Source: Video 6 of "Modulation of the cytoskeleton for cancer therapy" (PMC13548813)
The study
The author develops computer vision software that detects and tracks cytoskeletal features in live microscopy series, to measure microtubule and actin dynamics and drug effects. In fluorescent speckle microscopy only a small fraction of tubulin or actin subunits is labelled, so random clusters of a few fluorophores appear as dots (speckles) that mark positions on the polymer.

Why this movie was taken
It illustrates the speckle detection step. There is no caption or label; the text cites the file for speckle areas in band-pass (difference of Gaussians) images after image registration by cross-correlation. The specimen is not stated; it is probably a mitotic spindle with labelled tubulin, perhaps assembled in Xenopus egg extract, but this is inferred. No drug treatment is stated. Two grey panels show the same field: left, apparently the unfiltered fluorescence; right, apparently the filtered image with background removed. Brighter means more labelled subunits (left) or stronger filter response (right). 67 frames; interval and scale are not given.

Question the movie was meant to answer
Which bright spots in the raw images does the filter pick out as speckles, and how do they behave over time?

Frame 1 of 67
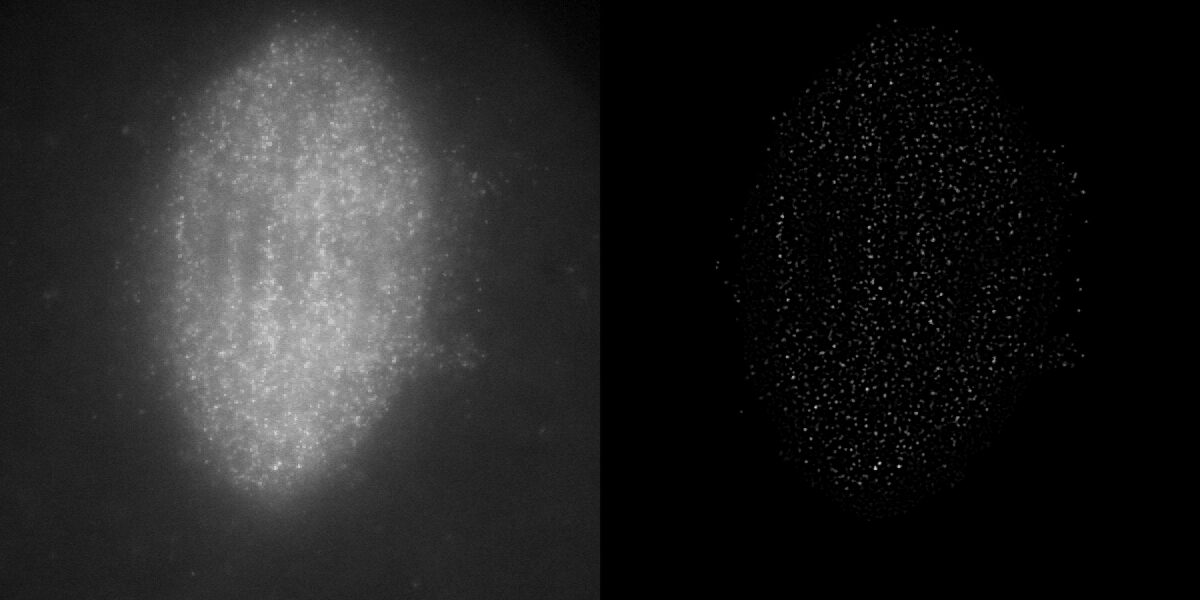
This is probably a mitotic spindle near metaphase: a dense, bipolar array of microtubules built from tubulin, only a little of it labelled. As each microtubule grows it takes up labelled and unlabelled subunits at random, so chance clusters stay in the lattice as speckles. In spindles studied elsewhere, kinesin-5 slides antiparallel microtubules apart and speckles flux toward the poles, while individual microtubules turn over within tens of seconds to minutes. A moving speckle therefore reports transport of the polymer; one that appears or vanishes can report assembly or loss, though bleaching and focus drift mimic loss.

Here the array is already assembled, tapering toward two ends, with faint streaks along its long axis that fit bundled microtubules. Darker lanes near the middle may be space between bundles or material that excludes tubulin, perhaps chromosomes, which are unlabelled. Much of the glow comes from overlapping and out-of-focus polymer plus free tubulin; the filter removes it and keeps compact peaks across the whole body, without strong enrichment at either pole. A few speckles lie beyond one flank, probably on peripheral microtubules or small aggregates. A single frame cannot show flux or turnover; the following frames must test whether these marks move poleward and how long they last.

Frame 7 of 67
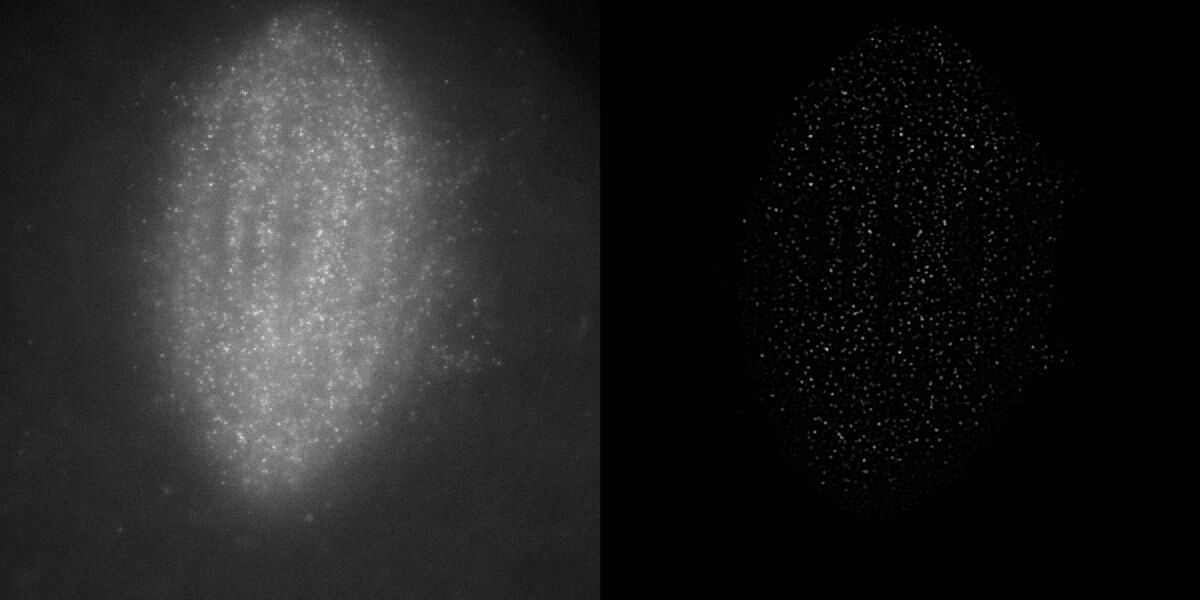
The spindle is in steady state and its polymer is already in poleward flux. From one frame to the next, the speckle pattern of the upper half shifts toward the upper pole and that of the lower half, as a rule, toward the lower pole. The two halves move apart by about 1.3% of the spindle's length per frame, so each half flows at roughly 0.7%, on top of a slight upward drift of the whole spindle. The step is about the size of one speckle, which is why a crowded field looks merely reshuffled. Elsewhere, in Xenopus egg extract, blocking kinesin-5 stops such transport [PMC5814149]; the same motor is a likely cause here.

Speckles match well over one frame, but few last through all of these frames, as expected if microtubules also grow and shrink. The lengthwise streaks and darker lanes near the middle stay in place, so bundles outlast the polymer flowing through them.

The body's diffuse glow falls slightly while the surroundings do not, and its speckles look sparser and sharper, so bleaching is likelier than net depolymerization.

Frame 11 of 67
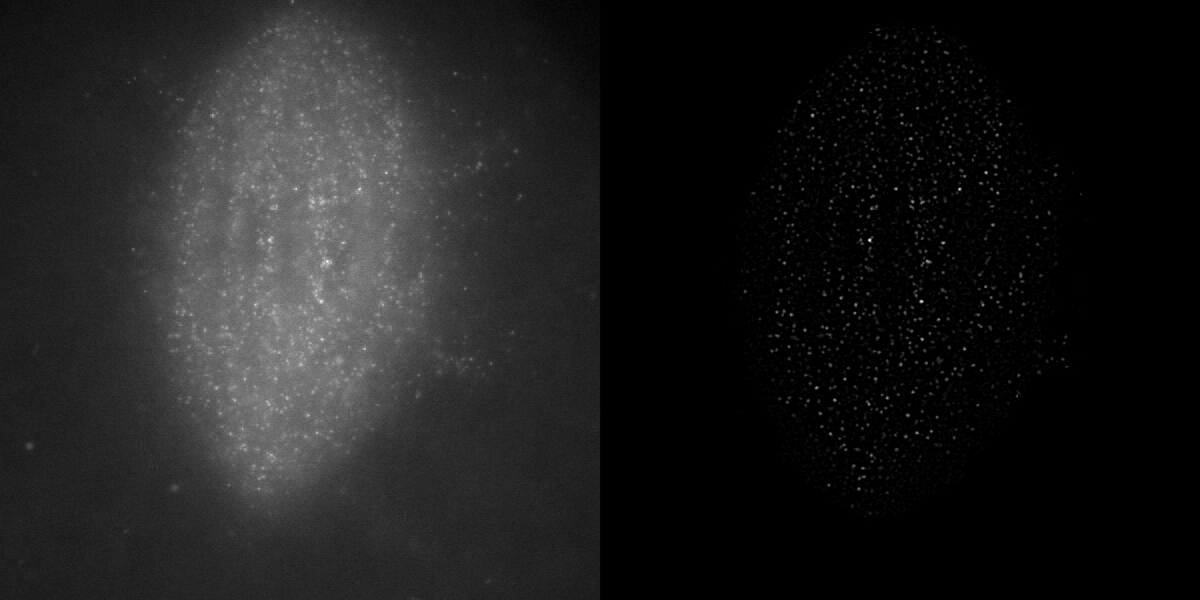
The spindle keeps its size and bipolar shape while flux continues: speckles in the upper half step toward the upper pole and those in the lower half toward the lower pole, each by roughly 0.6–0.9% of spindle length per frame. Near the middle the two streams overlap, as antiparallel microtubules sliding apart would make them: on the bundle left of the central darker space a bright mark starts toward the lower pole, while beside the space another edges the opposite way.

One compact cluster beside the space forms or comes into focus by frame 8 and stays almost level through frame 11. It may sit where opposed streams balance, or hold polymer or an aggregate that does not flux. Its stillness is an exception, not evidence against flux.

The glow falls by frame 11, but the surroundings dim in the same interval, so illumination or display scaling contributes along with bleaching. The spindle does not shrink, and the speckles beyond the upper flanks become clearer, which may be a small focus shift.

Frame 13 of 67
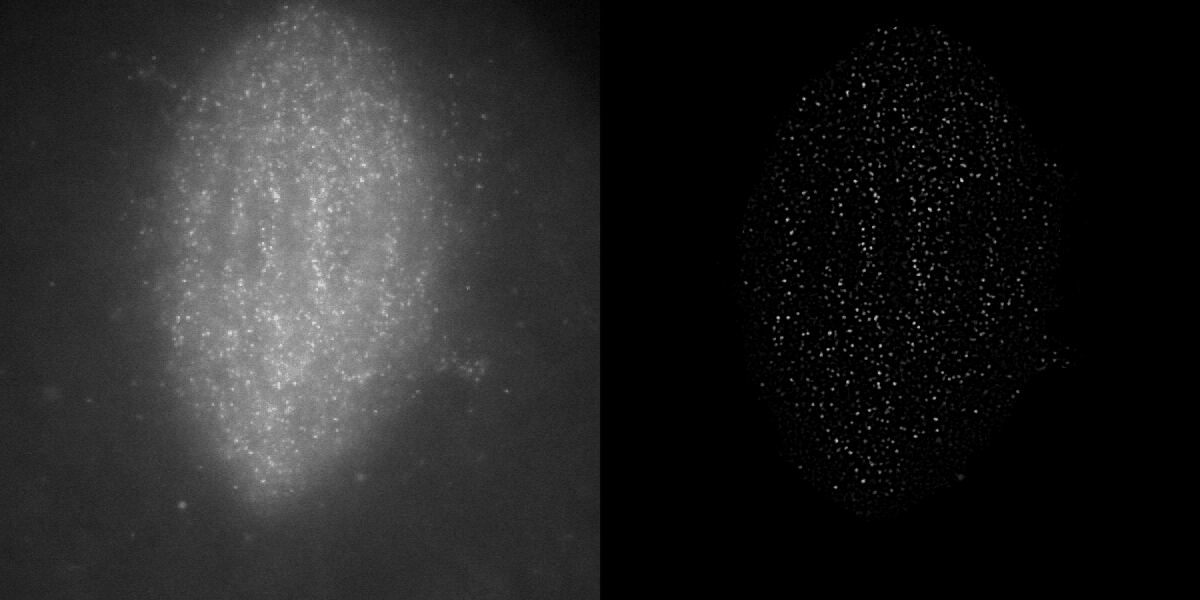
The spindle goes on fluxing while it holds its length, shape and parallel bundles. Almost every speckle that can be followed through these frames moves outward: in the upper half nearly all toward the upper pole, in the lower half all toward the lower pole. Around the middle both directions occur, more often toward the lower pole, which fits antiparallel microtubules interleaved there.

The compact cluster beside the central darker space loosens by frame 12 and is no longer recognizable by frame 13, when smaller speckles are strung along the same bundle. Sliding of its marks in different directions, together with turnover, would break it up like this, and it argues against a trapped aggregate. Across the space, a bright mark on the left bundle continues toward the lower pole.

The glow rises again by frame 13, and the surroundings brighten by about the same proportion. The change therefore affects the whole field, through illumination or display scaling, and is not polymer gain. The lower flank group stays beside the spindle, consistent with attachment.

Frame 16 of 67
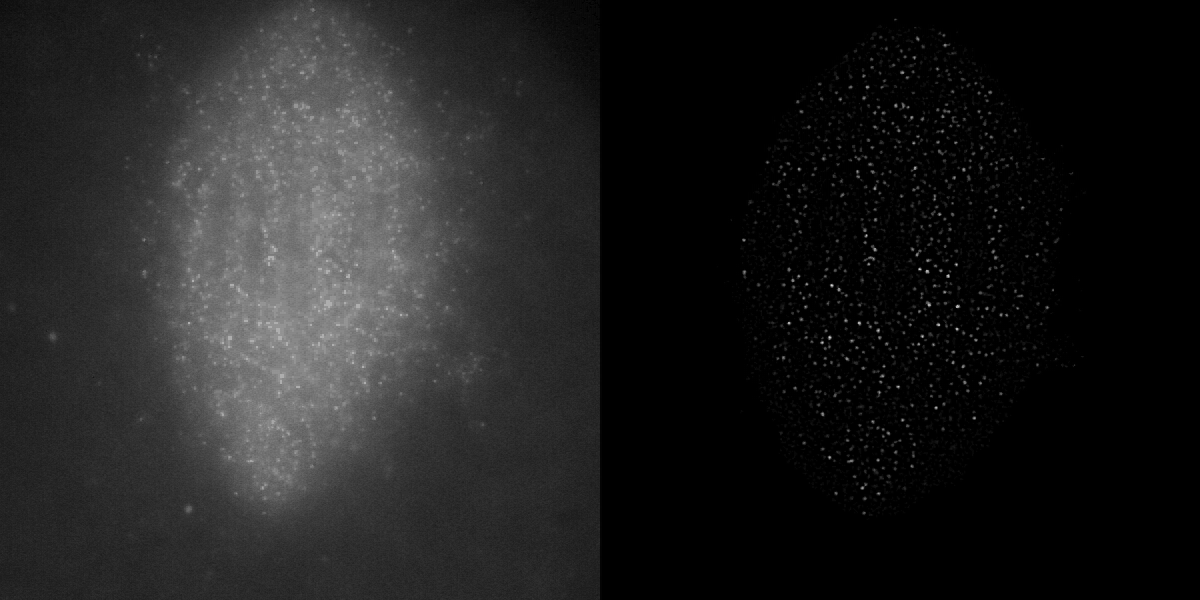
The spindle keeps carrying its polymer poleward, and the short row of speckles beside the central darker space is a stream rather than a fixed segment. The row looks level from frame 13 to 16 because it is short and its marks are replaced, while followed speckles in the middle zone slide both ways, mostly toward the lower pole. Farther out the directions separate: nearly all followed speckles in the upper half move toward the upper pole and all those in the lower half toward the lower pole, by about 0.5–0.8% of spindle length per frame. A place that stays marked need not hold longer-lived microtubules; continued supply of labelled polymer to the same bundle is enough.

Across the darker space, speckles on the opposite bundle edge toward the upper pole before the bundle becomes indistinct at frame 16.

By frame 16 the body dims and softens and the surroundings dim too, so the cause is illumination or scaling with image compression, not depolymerization. The lower flank group remains beside the spindle.

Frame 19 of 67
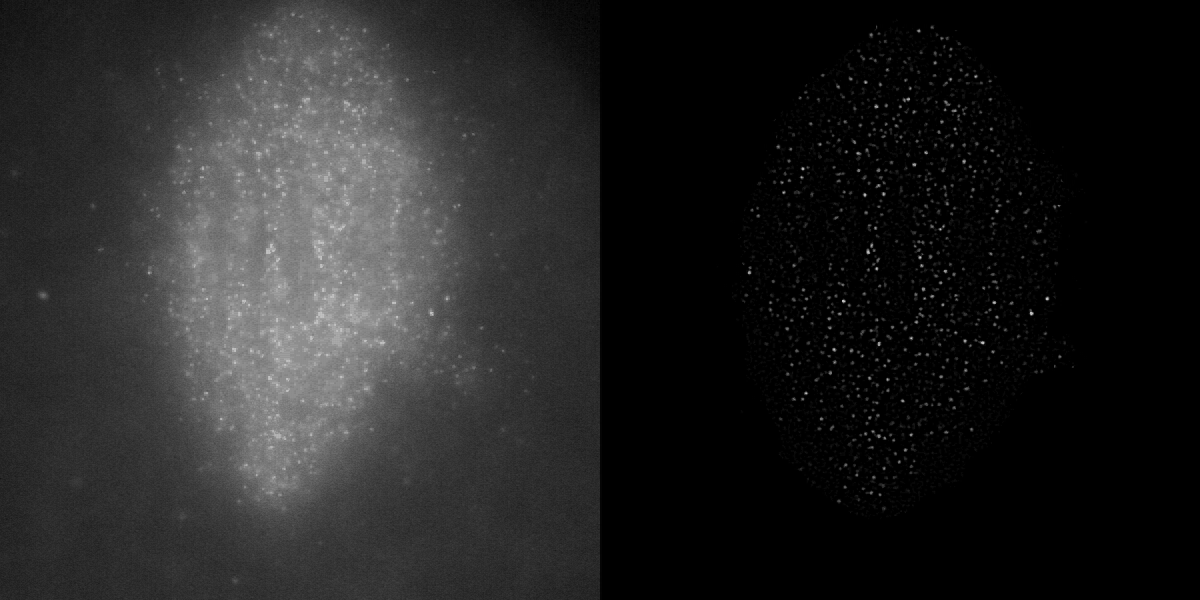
The spindle stays in steady state, and the left bundle beside the central darker space shows how flux works within one track: one of its speckles shifts toward the lower pole while another, slightly lower in the row, shifts toward the upper pole. Oppositely moving marks on one bundle are what antiparallel microtubules sliding past each other would give. The row as a whole therefore keeps its level although its parts do not. Away from the middle, all followed speckles in the upper half and all in the lower half move toward their own pole.

The opposite bundle, indistinct at frame 16, is speckled again by frame 17, so its fading was probably focus or compression. The lower end of the spindle now tapers more sharply than at the start, its width near the pole about a fifth smaller, through tighter pole focusing, turning of the array or a change of focal plane.

Outside, an isolated particle travels several times faster than the speckles, as a free aggregate carried by the medium would. Two bright flank marks at frame 19 cannot yet be told from aggregates entering focus.

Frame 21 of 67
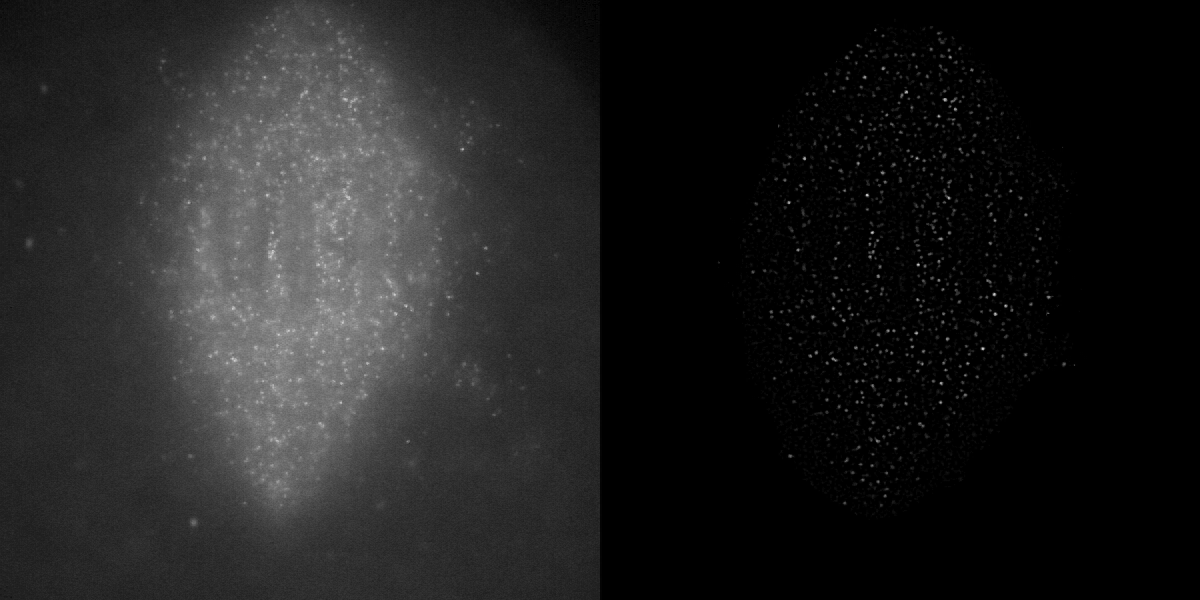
The spindle keeps its poles while flux runs through it. In the lower half every followed speckle moves toward the lower pole and in the upper half nearly all move toward the upper pole, by about 0.7–0.9% of spindle length per frame. The bundle beside the central darker space still carries a row of bright speckles, but the row is passing traffic: a mark near its lower end, followable in a chain of positions since about frame 8, has slid steadily toward the lower pole, while others climb. Recurrent marking of this track is therefore better explained by a rich supply of sliding polymer than by a standing segment.

The two bright flank marks of frame 19 are not distinct at frame 20, and different ones stand out nearby at frame 21, so they were probably aggregates or polymer passing through focus. Free particles outside move independently and faster than the speckles, whereas the lower flank group stays close to the spindle.

Glow falls again by frame 21 inside and outside the spindle alike, which means a whole-field change rather than polymer loss.

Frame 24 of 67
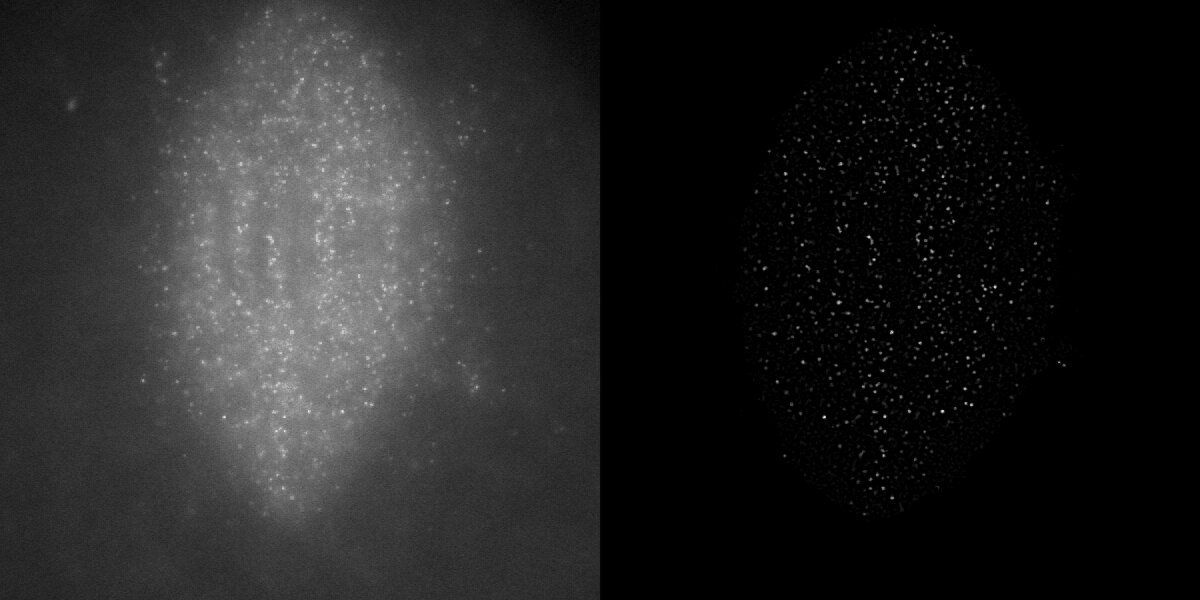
The row of speckles on the bundle beside the central darker space now splits along the spindle axis, and the split is opposed sliding made visible. By frame 24 an upper and a lower cluster stand apart: marks in the upper one have moved toward the upper pole, those in the lower one toward the lower pole, from nearly the same starting level around frame 21. This is expected where microtubules of opposite polarity share a bundle and are slid apart, in other spindles chiefly by kinesin-5. The same directions dominate elsewhere: nearly all followed speckles in the upper half go to the upper pole and all in the lower half to the lower pole.

Across the space, the opposite bundle's inner edge becomes a distinct speckled column by frames 23 and 24, and a bundle farther out sharpens. The lower pole softens meanwhile, so a change of focal depth probably contributes.

The peripheral groups remain beside the spindle. The lower one drifts slowly toward the lower pole, which would fit peripheral microtubules sharing in the flux. A free particle outside moves much faster.

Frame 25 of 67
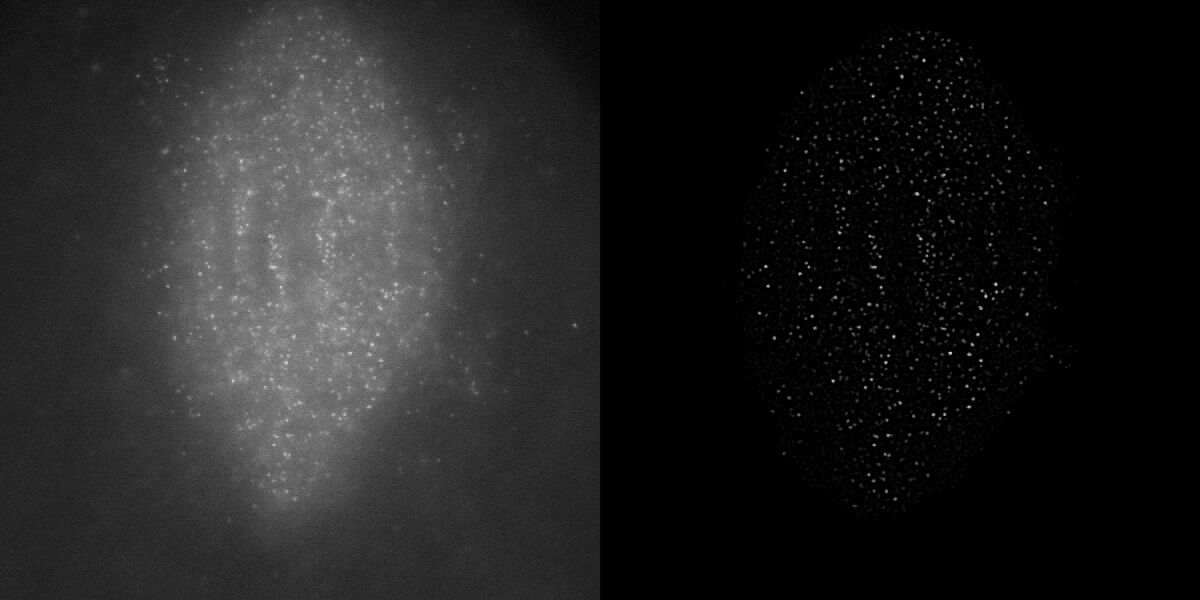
Over this single interval the spindle advances by one small step of poleward flux. The speckle pattern shifts toward the upper pole in the upper half and toward the lower pole in the lower half, by about half a percent of spindle length each, roughly the width of one speckle. Bundles bordering the central darker space therefore seem to keep their pattern at matching heights, although the marks on them are moving. In the middle zone seven followed speckles step toward the upper pole and ten toward the lower, so both polarities are present. One frame of apparent standstill cannot be taken as absence of flux.

The upper and lower clusters of frame 24 now read as a nearly continuous row, and the next bundle outward gains a short row of distinct speckles, through incorporation or focus.

Speckles near the lower pole sharpen, with faint glow beyond the tip, which supports a focus change rather than pole growth. The lower flank group stays beside the spindle, and the upper one looks more spread out.

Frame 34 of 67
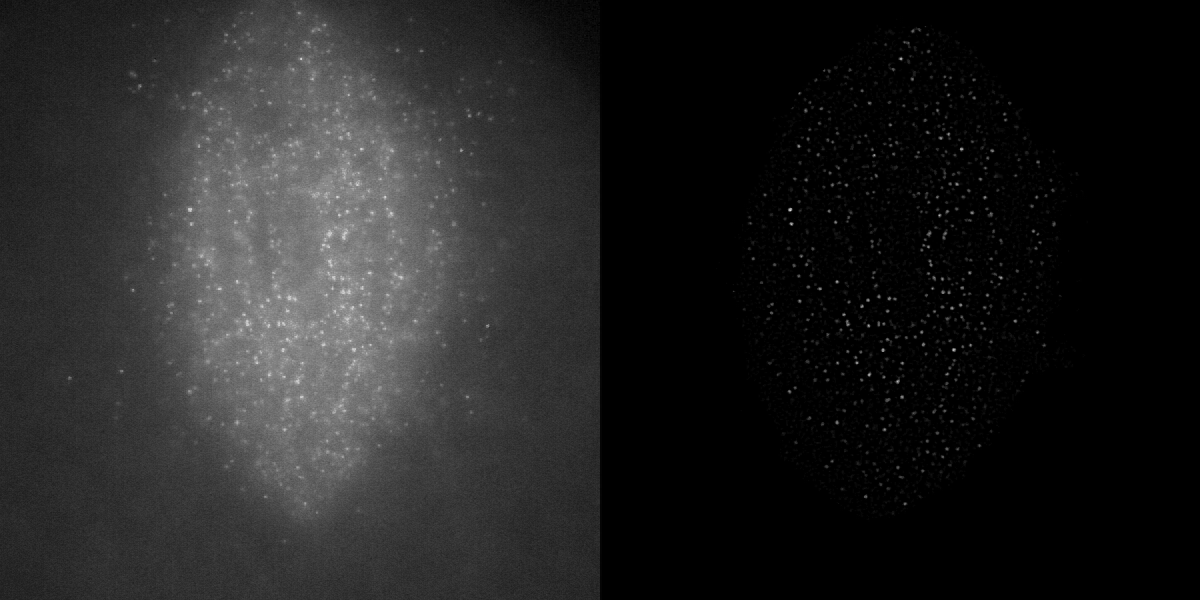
Poleward flux empties the long-lived row beside the central darker space. Its marks slide down the bundle toward the lower pole; the clearest one covers about 5% of spindle length between frames 25 and 34. They are not replaced at mid-spindle, so by frame 34 the track there is nearly bare and a looser group lies nearer the lower pole. Across the space a speckle in the upper half travels a similar distance toward the upper pole, so this is outward movement in both directions and not drift of the whole spindle.

On the opposite bundle a compact cluster below the middle nearly holds its level from frame 27 to 29 and then breaks up, as a group of mixed polarity might.

The spindle also begins to turn: its lower pole swings toward the right flank by a few degrees over this stretch. The slow turn cannot produce opposed lengthwise motion of this speed in the two halves.

The lower flank group drifts toward the lower pole and thins to isolated marks by frame 34, through transport, turnover or defocus.

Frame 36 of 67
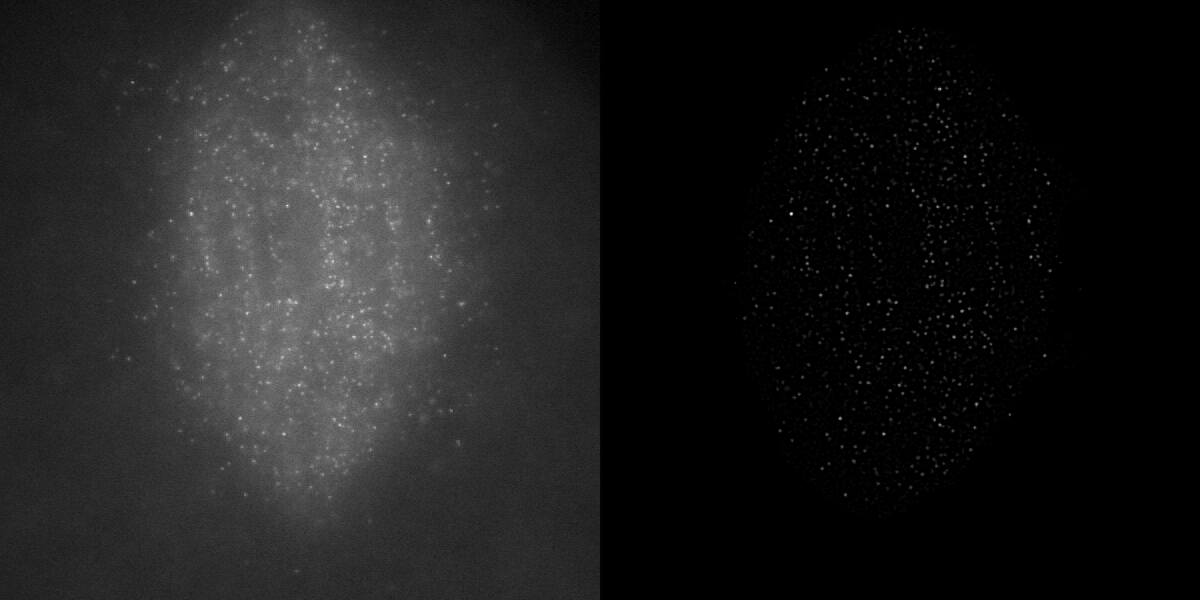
The spindle stays in steady state and its mid-spindle bundles come back into view as parallel tracks, so their softness at frame 34 was largely defocus. The bundle emptied by flux remains sparse even with sharp lanes, which confirms that its speckles were carried off or turned over. Throughout the array the outward stream continues: nearly all followed speckles in the upper half move toward the upper pole and all in the lower half toward the lower pole, by about 0.7–0.9% of spindle length per frame.

A few marks lag. A small group just below the central darker space creeps toward the lower pole at roughly half the usual rate or less. In Xenopus extracts, kinetochore microtubules flux more slowly than their neighbours [PMC9364240], so these could lie on kinetochore fibres, but unlabelled chromosomes leave that a guess. The dense column across the space keeps its lower end near the same level while speckles around it go both ways.

By frame 36 the glow and filter response fall, and the surroundings dim too, which points to illumination or scaling rather than disassembly.

